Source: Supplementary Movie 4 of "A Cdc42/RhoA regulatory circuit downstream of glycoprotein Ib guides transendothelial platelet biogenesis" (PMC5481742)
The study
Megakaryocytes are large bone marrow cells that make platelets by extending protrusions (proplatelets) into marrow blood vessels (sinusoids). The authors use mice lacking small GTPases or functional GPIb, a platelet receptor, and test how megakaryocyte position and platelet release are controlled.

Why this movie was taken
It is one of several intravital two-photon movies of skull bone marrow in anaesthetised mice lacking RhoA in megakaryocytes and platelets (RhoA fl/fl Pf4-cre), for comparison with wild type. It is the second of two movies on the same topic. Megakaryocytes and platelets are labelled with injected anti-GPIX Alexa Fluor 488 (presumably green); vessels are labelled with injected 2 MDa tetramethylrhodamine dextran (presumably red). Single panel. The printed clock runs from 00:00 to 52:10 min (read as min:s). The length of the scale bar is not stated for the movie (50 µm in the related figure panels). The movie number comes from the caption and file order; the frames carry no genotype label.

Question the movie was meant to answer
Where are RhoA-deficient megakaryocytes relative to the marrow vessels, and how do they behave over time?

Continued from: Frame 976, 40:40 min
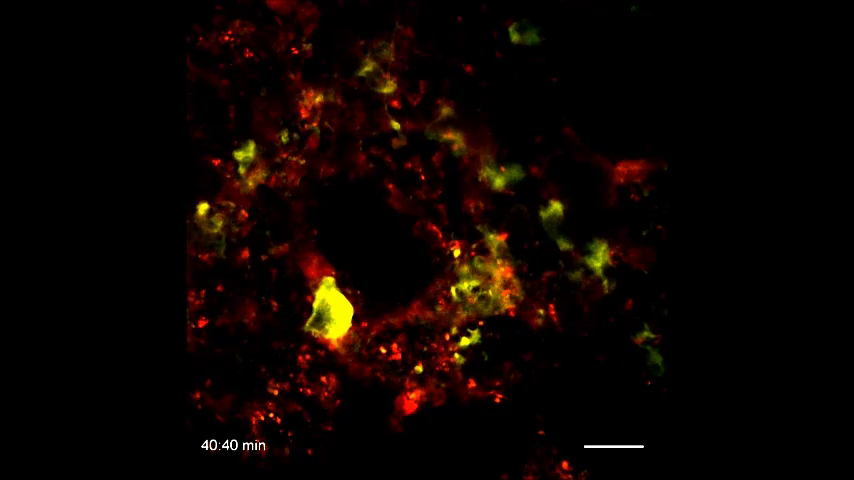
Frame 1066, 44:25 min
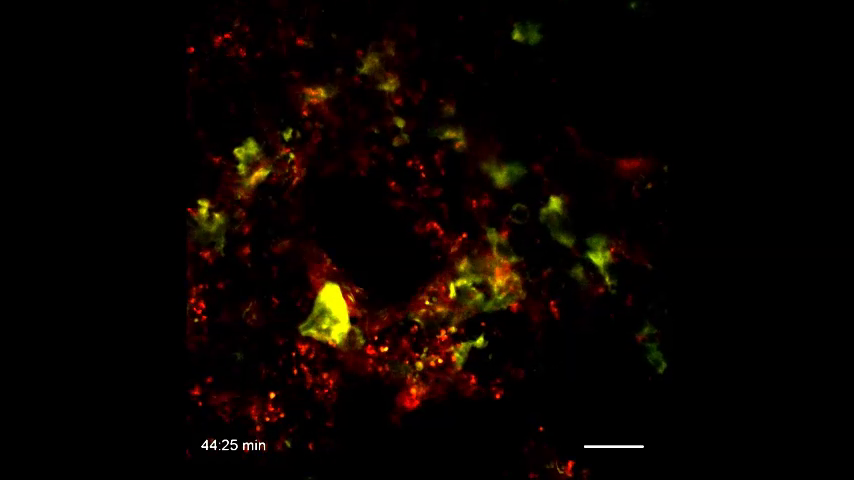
The rounded RhoA-deficient megakaryocyte stops advancing along the sinusoid and changes shape where it is. Its tapered rear stays almost fixed while its flank broadens away from the unlabelled space, giving a triangular outline with a pointed corner by 44:25. Lodging in a narrow or branching lumen could cause this, as could spreading against the wall. GPIX-positive streaks, probably platelets, appear along its opposite side at 42:30 and more clearly at 44:25, as the bright dextran behind it fades. This suggests that blood slips past, draining plasma held up behind a partial plug.

The dim round body pressed against the cell's front becomes clearer from 41:15 and is rimmed by 44:25. It is probably the lodged body that the cell ran into, although a lobe of the moving cell is possible.

The tethered process's thread shortens toward the upper megakaryocyte: it still reaches beyond that cell at 41:15, ends in a small bright bead beside it at 41:50, and is no longer visible past it by 42:20. A faint link from the upper cell to the swelling beside the lower round body persists. Retraction, breakage or tilting out of the plane could explain this; no departing fragment is visible.

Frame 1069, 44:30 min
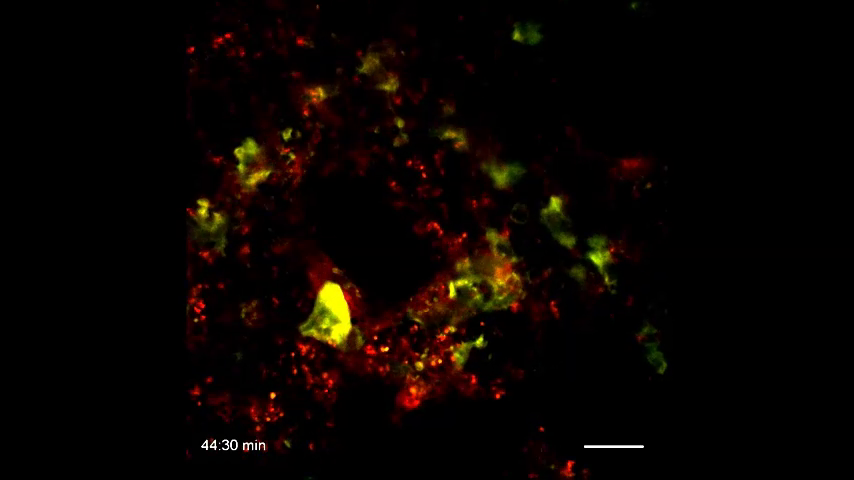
Blood keeps slipping past the rounded RhoA-deficient megakaryocyte while the cell itself stays put: over these five seconds its triangular outline and pointed corner are essentially unchanged. Along its side facing the unlabelled space, the parallel GPIX-positive streaks give way to a short row of dots and loops near the vessel wall, with more dextran visible between them and the cell. Different platelets have probably entered this narrow gap. Their more compact shapes could mean slower local flow, although one brief change cannot establish that. GPIX-positive dots also change position in the channel toward the large mass, so the lumen remains open on both sides of the lodged cell.

The dim, rimmed body stays at the cell's front, which modestly favours a separate lodged body or a stable lobe over passing blood contents. Small dark gaps sharpen within the large mass, more likely through unlabelled cells passing or a slight focal change than through remodelling.

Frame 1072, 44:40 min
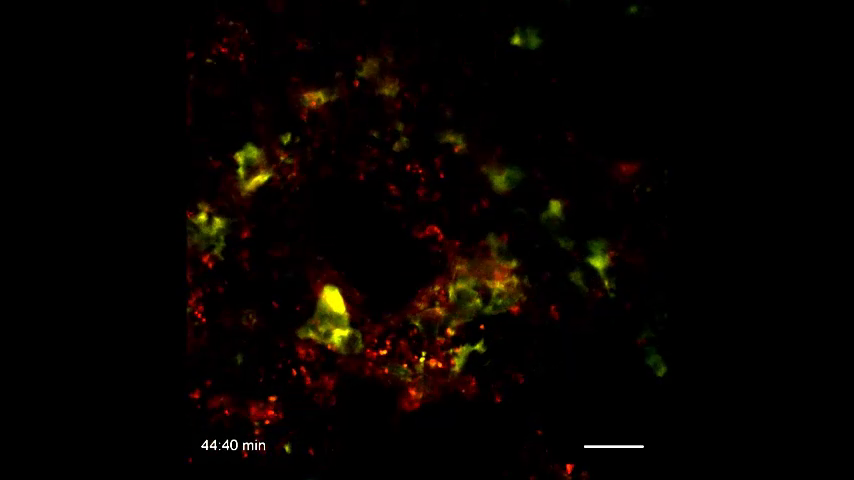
The RhoA-deficient megakaryocytes probably did not remodel in these ten seconds. The whole tissue shifts slightly, and distant cells change together: an elongated megakaryocyte beyond the large mass loses its middle, and the mass shows clearer rounded profiles. A small movement that changes the focal depth explains this better than simultaneous shape change.

The new plane reveals more of the stalled, rounded megakaryocyte. GPIX stays strong in its tapered rear, its middle is dimmer, and the body at its front now has a nearly complete rim around a dark centre. Strong GPIX where the two meet could be closely apposed or overlapping membranes. This favours a separate cell or large fragment pressed against the megakaryocyte, or a discrete lobe of it, over passing blood contents, but one plane cannot show whether they are continuous.

The dots and loops between this megakaryocyte and the unlabelled space are gone and dextran there is weaker. Platelets may have been carried onward, but the focal shift prevents any conclusion about flow.

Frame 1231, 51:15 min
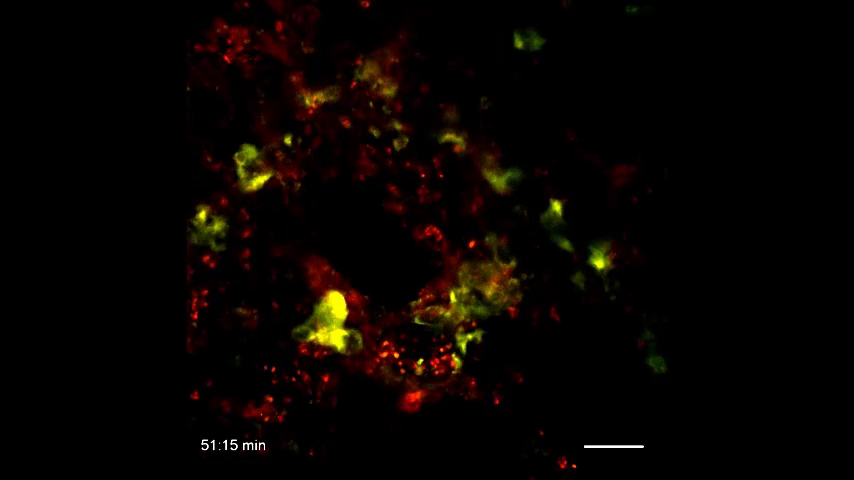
The rounded RhoA-deficient megakaryocyte stays lodged in the sinusoid for these six and a half minutes, so its earlier travel has essentially ended. Its rear becomes blunter and shifts only a few micrometres (if the bar is 50 µm), while the corner away from the unlabelled space gains a rounded, GPIX-rimmed lobe by 51:15. Settling into a side branch or spreading on the wall could explain this. The rimmed body at its front remains attached or tightly apposed, making passing blood contents very unlikely.

Dextran builds up behind the rear by 46:55, with streaks squeezing past, fades by about 50:10 and returns by 51:15. Flow past this partial plug is therefore probably intermittent, although dextran also rises in distant vessels at the end, so focus may contribute.

At the large mass's luminal edge, a rimmed, dextran-overlapping profile seen at 45:45 flattens into a spindle by 50:10, perhaps a lobe deformed by flow or tilting. No proplatelet release is evident.

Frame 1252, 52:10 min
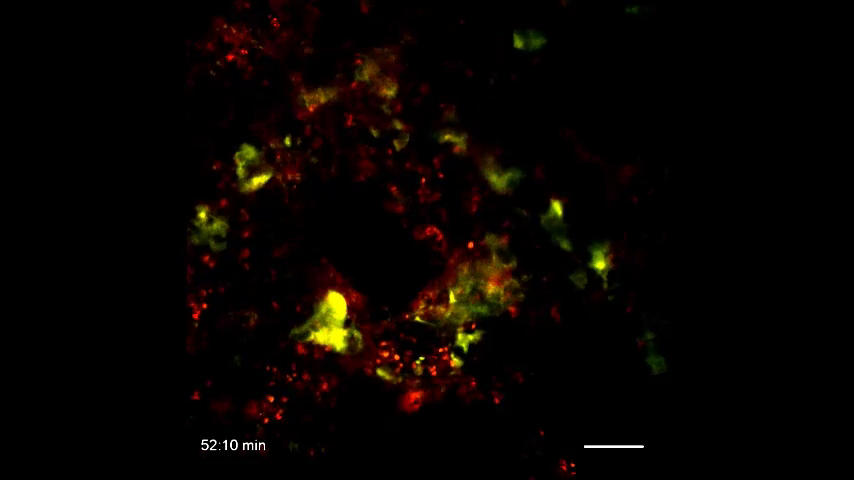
The rounded RhoA-deficient megakaryocyte ends the movie still lodged in the sinusoid, with the rimmed body against its front. The lobe at its outer corner flattens into a point, so that bulge was transient, perhaps pushed by flow or tilted out of the plane. Dextran behind its rear drops by 51:30, refills by 51:55 and falls again at 52:10 while the cell outline barely changes. This supports intermittent flow past a partial plug, although small focal shifts may add to it.

Along the lower vessel, a faint GPIX-positive patch becomes a compact, curved body by 51:55 and stays there, probably a large platelet-lineage fragment that has lodged or a cell part entering the plane; no parent releases it. The rimmed spindle at the large mass's luminal edge breaks up into changing dots and streaks, leaving a thin strand. Passing platelets therefore probably formed part of it, making my deformed-lobe reading less secure.

Overall, most megakaryocytes stayed put, while one whole cell travelled along a sinusoid and stalled, probably inside the lumen.

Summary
Megakaryocytes normally stay outside marrow sinusoids and send proplatelets through the endothelium, where flow helps release platelets. In this RhoA-deficient mouse, most GPIX-positive bodies stayed put beside or overlapping dextran-filled vessels for 52 minutes. The activity lay in blood contents, one process and one cell. A winding process tethered to a small round body recoiled by 15:30, lengthened again from 18:30, drew out beyond view after 30:00, and its outer thread was gone by about 42:20; no release was seen. A rimmed, megakaryocyte-sized body persisted in the sinusoid below the unlabelled space while streaks, probably platelets, passed it. The rounded megakaryocyte farther along that vessel lengthened in place by about 08:00, began creeping after 28:20, travelled as a whole cell from 30:00, ran into the lodged body at about 37:20 to 38:10, pushed it nearly 10 µm (if the bar is 50 µm), and stalled by 44:25 with that body probably still at its front. Dextran behind it rose and fell, suggesting intermittent flow past a partial plug. Passive carriage by blood is likely, but crawling is possible.

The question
The movie answers this largely. Most megakaryocytes lie next to, or overlap, sinusoids and are nearly stationary. At least one, and probably the lodged body too, appears to be inside a vessel. The strongest evidence here is the rounded cell's displacement between 28:20 and 40:40, together with dextran collecting behind it; 13:45 shows the lodged body ringed by tracer, and 44:25 to 52:10 show the stall. The companion movie shows the same field, apparently earlier: the stretch of vessel where the rounded cell sits is first filled with dextran and passing platelets, and the cell then appears within it. That fits the authors' caption for both movies, intrasinusoidal adhesion of RhoA-deficient megakaryocytes. A single optical plane still cannot separate luminal cells from those pressing on the wall, or above or below it, and no cell is seen crossing endothelium. In frames sampled from the paper's wild-type movie, most megakaryocytes lie in marrow islands beside wide, evenly filled sinusoids and none changes place, but a few bodies overlap dextran there too. One field per genotype cannot attribute these behaviours to RhoA loss.

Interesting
First, the travelling cell stalls against a rimmed body while dextran behind it rises and falls. Intraluminal megakaryocytes may obstruct sinusoids and catch one another. I am moderately confident of partial plugging, less so of the cause. Z-stacks with an endothelial label and tracked red cells would test it.

Second, the tethered process extends, recoils and re-extends, at times roughly 5 to 6 µm/min if the bar is 50 µm, faster than typical microtubule-driven elongation in culture. Flow may stretch it elastically. In normal mouse marrow most projections into sinusoids are large protrusions rather than fine proplatelets (PMC6211653), so the thick, swollen form need not reflect RhoA loss. Confidence is moderate for reversibility and low for mechanism; a tubulin reporter and brief flow changes would separate stretching, sliding and tilting.

Third, the travelling cell's GPIX signal rises strongly between 31 and 39 minutes, until it overloads the detector, while distant cells change little. The wide dimming of other cells at 40:40 is lowered detector sensitivity, not biology. The cell may have compacted, folding its surface membrane, or gained antibody access inside the vessel, but movement into focus is equally plausible. Confidence is low; volumetric imaging with a genetically encoded membrane reporter would distinguish these.

